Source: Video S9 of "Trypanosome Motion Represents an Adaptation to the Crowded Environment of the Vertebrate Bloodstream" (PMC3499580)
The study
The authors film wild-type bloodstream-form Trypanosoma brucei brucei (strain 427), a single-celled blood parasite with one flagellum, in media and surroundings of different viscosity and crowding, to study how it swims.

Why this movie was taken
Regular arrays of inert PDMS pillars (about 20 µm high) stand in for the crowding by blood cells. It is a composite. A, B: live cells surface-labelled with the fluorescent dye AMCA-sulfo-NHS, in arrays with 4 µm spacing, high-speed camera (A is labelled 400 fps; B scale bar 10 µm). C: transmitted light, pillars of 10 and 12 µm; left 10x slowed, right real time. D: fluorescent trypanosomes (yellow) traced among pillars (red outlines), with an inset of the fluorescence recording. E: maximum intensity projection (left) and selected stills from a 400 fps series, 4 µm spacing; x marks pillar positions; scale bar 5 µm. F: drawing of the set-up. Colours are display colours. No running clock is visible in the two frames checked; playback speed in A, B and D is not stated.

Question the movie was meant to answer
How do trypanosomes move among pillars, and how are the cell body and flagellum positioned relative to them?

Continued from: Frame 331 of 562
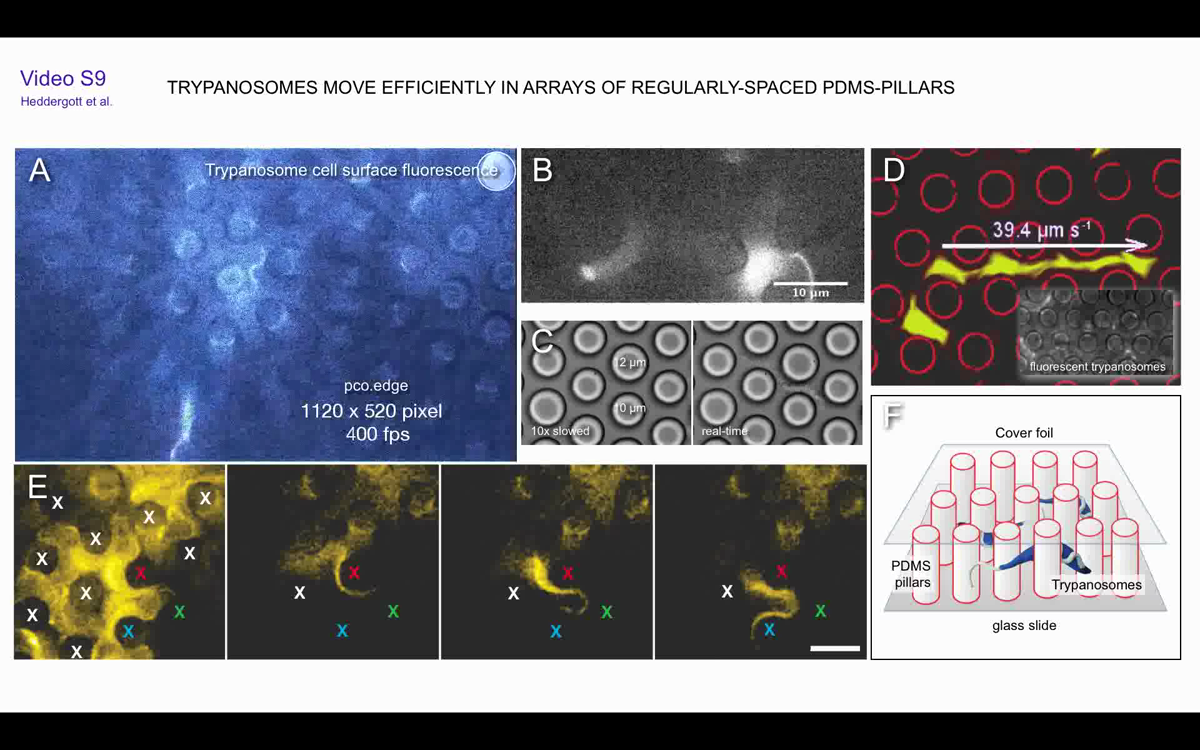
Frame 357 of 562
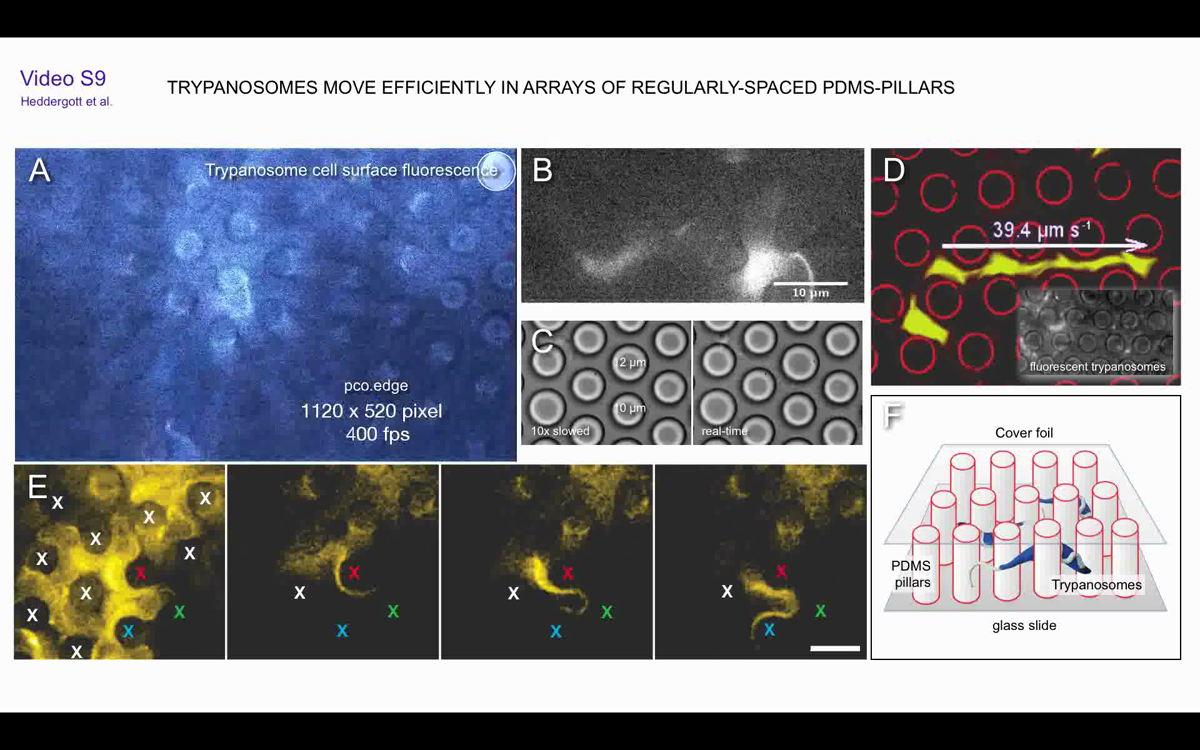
The lower trypanosome in A keeps beating at the edge of view, but its thick body is no longer in focus. The straight body fades to a faint haze within the gap while a thin, probably flagellar, stretch remains beyond it, shortens, nearly disappears, then returns as a low arc and a hook. A body sliding out behind its flagellum should have been the last part seen, so the cell probably tilted or rolled in depth rather than simply swimming off. The straight pose I read as the end of a turn may therefore have been partly a tilt.

The central cell draws its thin process out of the upper-right gap, and a bright edge then appears along the lower-right side of the same pillar. The cell probably swings around the pillar, although a second segment coming into focus would look similar.

In B, the left cell's rear spot dims as its body unfolds through an arc into a long, shallow wave reaching across the open space. This is again a three-dimensional beat, and the rear makes no clear advance in this interval. The other cell's arc stays fixed.

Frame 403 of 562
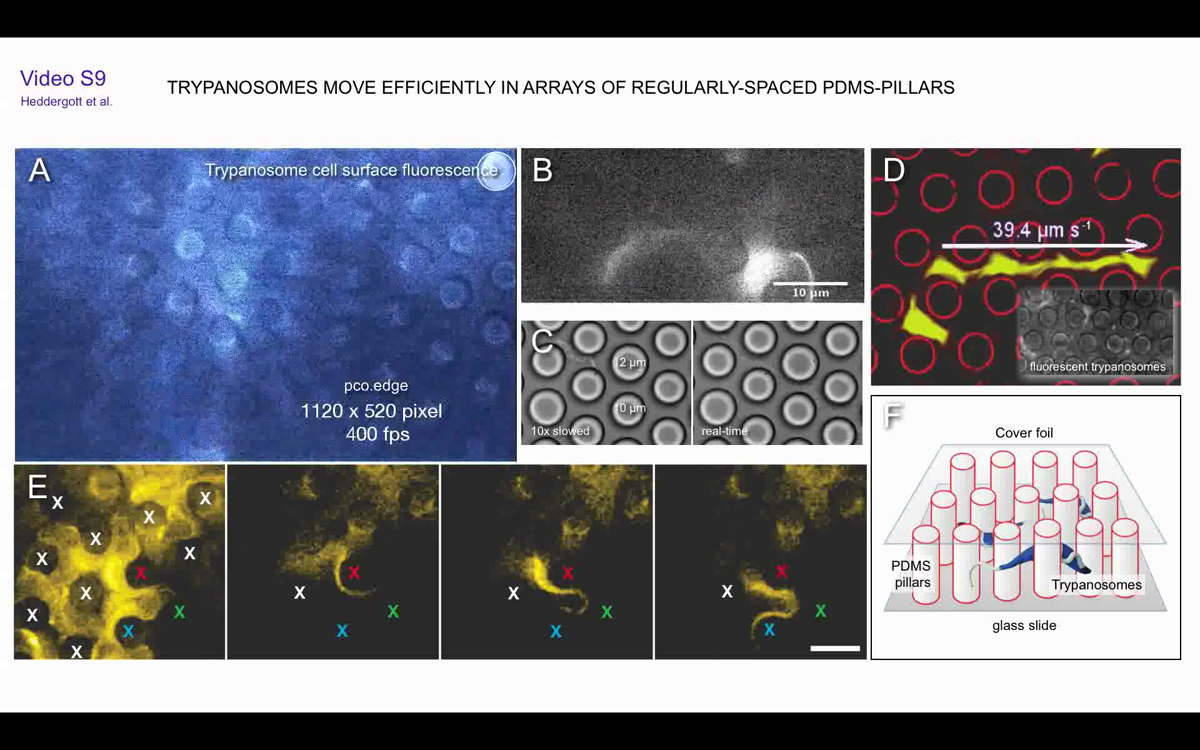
The lower trypanosome in A probably leaves the field flagellum-first. Its hook opens into an oblique arc that lengthens and brightens, a broader, blurred stretch follows, and then only a bright fragment remains at the edge before the cell fades to haze. A thick part appearing after the thin one fits a body drawn along behind its flagellum, so the cell's earlier loss of focus looks more like a temporary tilt during progress. Sinking out of focus could still end the sequence the same way.

The central cell swings its labelled edge around its pillar. The edge first runs down the right side, straightens into a streak reaching past the pillar, then curls into a cup beneath it and ends as a short oblique segment in the lower gap. This supports pivoting around the pillar, probably as the beat probes successive gaps.

In B, the left cell fades, arches, sweeps a faint thin end far forward and arches again, and its rear end moves up by about 3 µm. Its beat is therefore pulling it forward, thin end first; the other arc stays fixed.

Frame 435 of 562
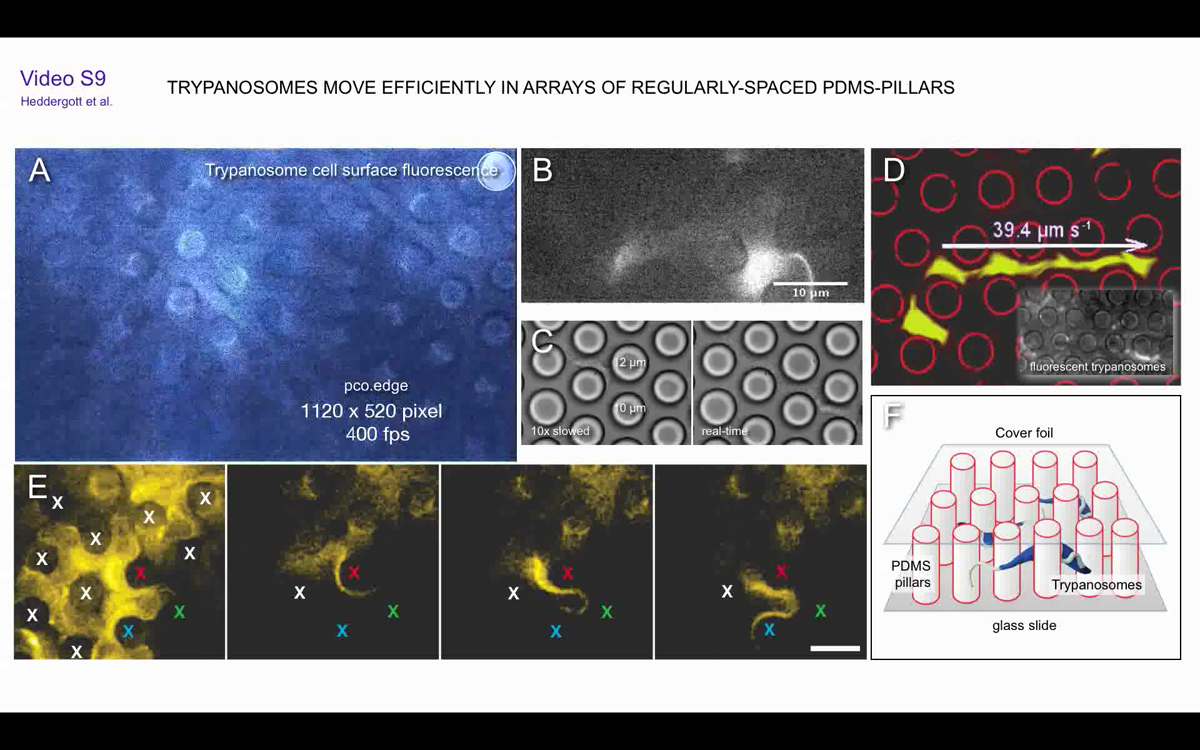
The central trypanosome in A probably keeps swinging around its pillar into the next gap. Its short oblique segment in the gap below the pillar is briefly sharp, then fades; a broad oblique band with one sharper edge then appears in the following gap round, between this pillar and its left-hand neighbour. The broad glow suggests that part of the cell lies above or below the focal plane during the move. One cell pivoting around the pillar explains this best, although a second cell coming into focus in the new gap could look similar.

The lower cell's departure was less complete than I suggested: a bright fragment flares again at the edge of view, then disappears. It was probably still beating just beyond the edge, although another cell could account for the fragment.

In B, the left cell's arch fades, returns as a short slanted streak, sweeps its thin end faintly upward and shortens to a bright segment, its rear end creeping forward by about 1 µm. The other arc stays fixed. D's inset shows bright cells changing position among the pillars, so the array remains passable, though individual paths cannot be followed.

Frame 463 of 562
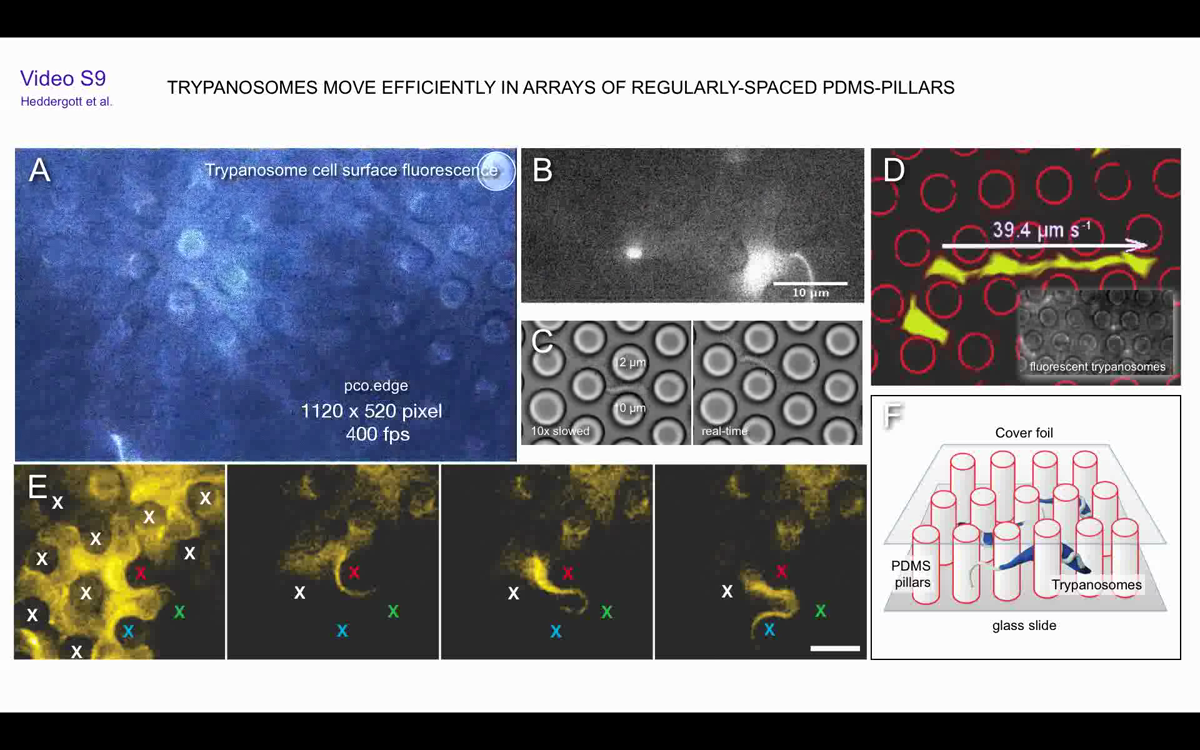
A labelled trypanosome in A pushes a thin, probably flagellar, end back into view at the lower edge, beating as it comes. A low, hooked arc appears first, then lengthens into an oblique process leaning into the gap, swings more upright and finally shortens while brightening. The swing fits a bending wave, and the shortening probably reflects tilt or partial withdrawal. This may be the cell that left, still beating just outside the view, so its exit need not have been a completed passage; a newcomer is equally possible.

The central cell's oblique edge sharpens briefly in its new gap, then dissolves toward an even glow around the pillars, which fits a tilt or descent out of focus.

In B, the left cell's end blurs into broad haze, then the cell condenses into a sharp spot that persists, probably because it has turned along the optical axis. The spot lies 2–3 µm ahead of where the cell's rear was, about 9 µm from where that rear first came into view, so this cell is rolling and tilting while it advances. The other arc stays fixed. C replays the same trypanosome's passage, so its cells in the gaps are not new ones.

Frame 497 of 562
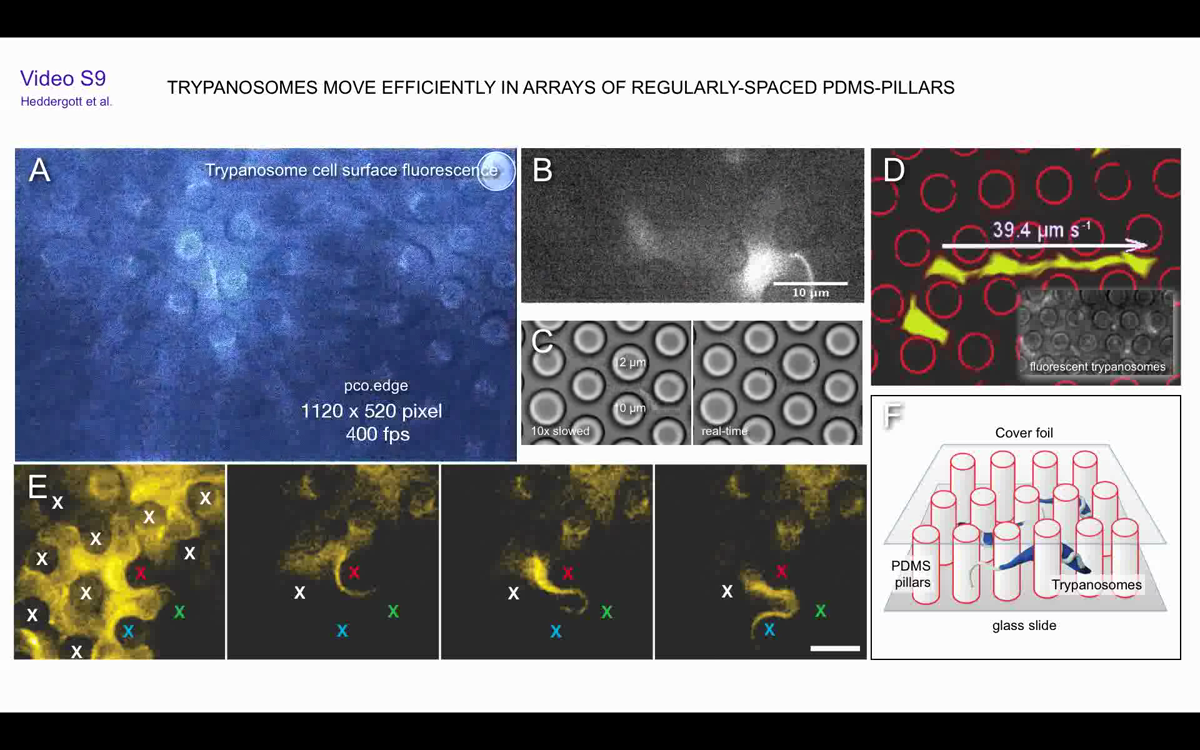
The central trypanosome in A is still beating beside its pillar and probably tilts back toward the focal plane, now on the upper-left side. Its glow stays even at first, then a small bright spot appears in the gap between the ringed pillar and its lower-right neighbour and lengthens into a thin, nearly straight process along that neighbour's side. A flagellar segment turning from end-on to lengthwise would do this. It supports a cell that had tilted or sunk while working its way around this neighbouring pillar, although another cell could have entered the gap.

The cell at A's lower edge leans its thin end over, curls it, swings it upright, then withdraws it until nothing is left in view. That continues the beat but gives no direction of travel.

In B, the left cell's end-on spot fades and its thin end swings up through broad haze into a blurred hook, then loosens. The spot was therefore a passing phase of the three-dimensional beat, not a resting pose. The other arc remains fixed.

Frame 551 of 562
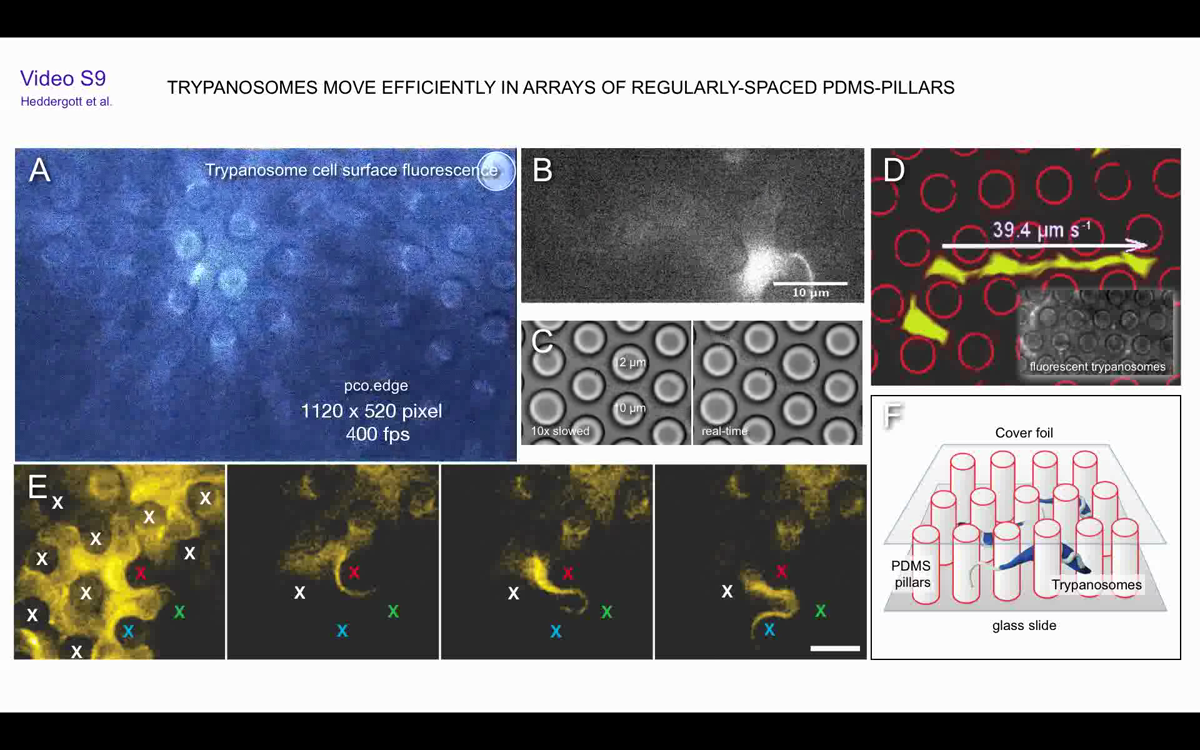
The central trypanosome in A keeps beating within one gap, between the ringed pillar and its lower-right neighbour. Its thin streak shortens to a spot at the upper end of the gap, extends as a bright oblique process across it, and fades. A short segment then returns beside the neighbour, shrinks to a spot lower in the gap, and ends as a brighter, thicker piece. This alternation between end-on and lengthwise views fits a flagellum, perhaps finally part of the body, swinging and rolling through the focal plane. It supports the view that the cell stayed here at varying depth, without visible net travel. The neighbouring pillar now also shows a bright ring, strengthening the reading of such rings as scattered light from a nearby labelled cell.

In B, the left cell's hook dissolves into broad haze, so its beat can no longer be followed; the other arc stays fixed. The lower cell in A does not return, leaving its exit probable but unproven.

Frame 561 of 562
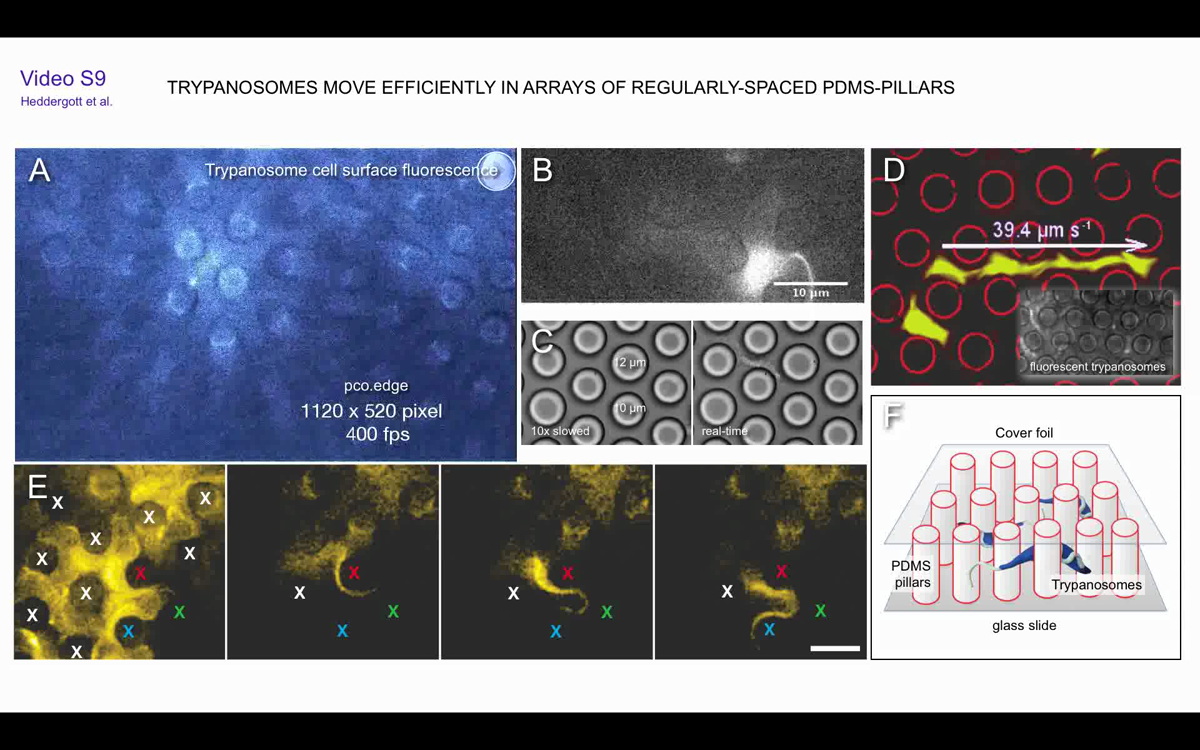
The central trypanosome in A is still beating within the same gap as the recording ends. Its thick piece brightens and lengthens into an oblique process between the ringed pillar and its neighbours, then fades to a small spot at the lower end of the gap. This repeats the earlier switch between lengthwise and end-on views, so the labelled segment is swinging or rolling through the focal plane.

C's real-time view has started again on the same passage, with the trypanosome curving through the first gap. In B, the left cell remains haze and the other arc stays fixed.

Overall, A and B support a tip-to-base beat that bends the elastic body around pillars. It advances some cells flagellum-first, as with A's lower cell and B's left cell, while A's central cell works its way around one pillar. C shows that travel through many gaps can be sustained, in line with D's trace. Pillar contact and pushing remain inferred, and without an open-medium comparison this movie cannot show that pillars speed swimming.

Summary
The trypanosome swims with one flagellum attached along an elastic, microtubule-braced body, so each bending wave also bends and probably rolls the cell. Playback speed is unknown for A and B, so times are frame numbers; the picture before frame 115 is a held still, not recording. In C, one trypanosome crosses the whole view (115–151 in real time, about 55 µm), bending alternately around successive pillars; both views then replay it, the slowed copy taking five times as many frames. In A, the lower cell mostly reoriented within about one pillar spacing (203–269). It then curled its thin, probably anterior, end around a pillar and drew its thick body into the next gap (269–331), the passage shown in E. It faded, reappeared and probably left flagellum-first by 403, although bright fragments later flared at the edge (435–497). A central cell probably worked its way around one pillar, appearing in the gaps below (203), beside (225–357), below again (370–410) and on the far side (430–561). In B, the left cell beat repeatedly, brought its rear end into view (285–289) and advanced it about 9 µm by 463 before dissolving into haze, while its neighbour's arc never changed. D's trace is labelled 39.4 µm/s.

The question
Largely answered for movement and posture. Trypanosomes move through gaps by bending to fit them: the thin flagellar end curves around one pillar while the thicker body lies in the gap behind, and successive bends have opposite curvature around neighbouring pillars (A, 289–331, with E's stills; C, 115–151). Bends appearing first at the thin end and later nearer the body (B, 225–269; A, 289–331) support a tip-to-base wave, and the cells that carry them advance thin end first. Pillar contact, pushing and depth position are not resolved, and with no open-medium comparison the movie cannot show that pillars improve swimming. D's speed comes from a finished trace, not motion I measured.

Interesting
1. Cells differ in how well beating becomes travel. C's cell crosses many gaps, B's left cell advances slowly while rolling, and A's central cell stays at one pillar but probably circles it. I am confident of C's and B's advance, less so that A's central light is one cell throughout. Tracking both cell ends in three dimensions, with varied spacing and non-stick pillar coatings, would show what holds a cell at a pillar. Another movie of this study shows a trypanosome moving rear-first between such pillars, so the leading end needs marking.

2. Labelled segments repeatedly shrink to bright spots and unfold again (B, about 127, 158, 190 and 454–466; A, 497–561). The first three in B are about 30 frames apart, which suggests a regular beat. This probably means rolling and out-of-plane bending despite confinement; drifting focus is a weaker alternative. Fast multi-plane imaging with a separate flagellum marker could measure rolling, its handedness and whether pillars limit it.

3. The bright body and thin arc on B's right stay fixed throughout. This might be a stuck or paralysed cell, or light along a pillar edge beside an out-of-focus body. I am unsure. Refocusing, a flagellum marker and a viability dye would tell; if it is a live cell, releasing it gently would test whether beating resumes.

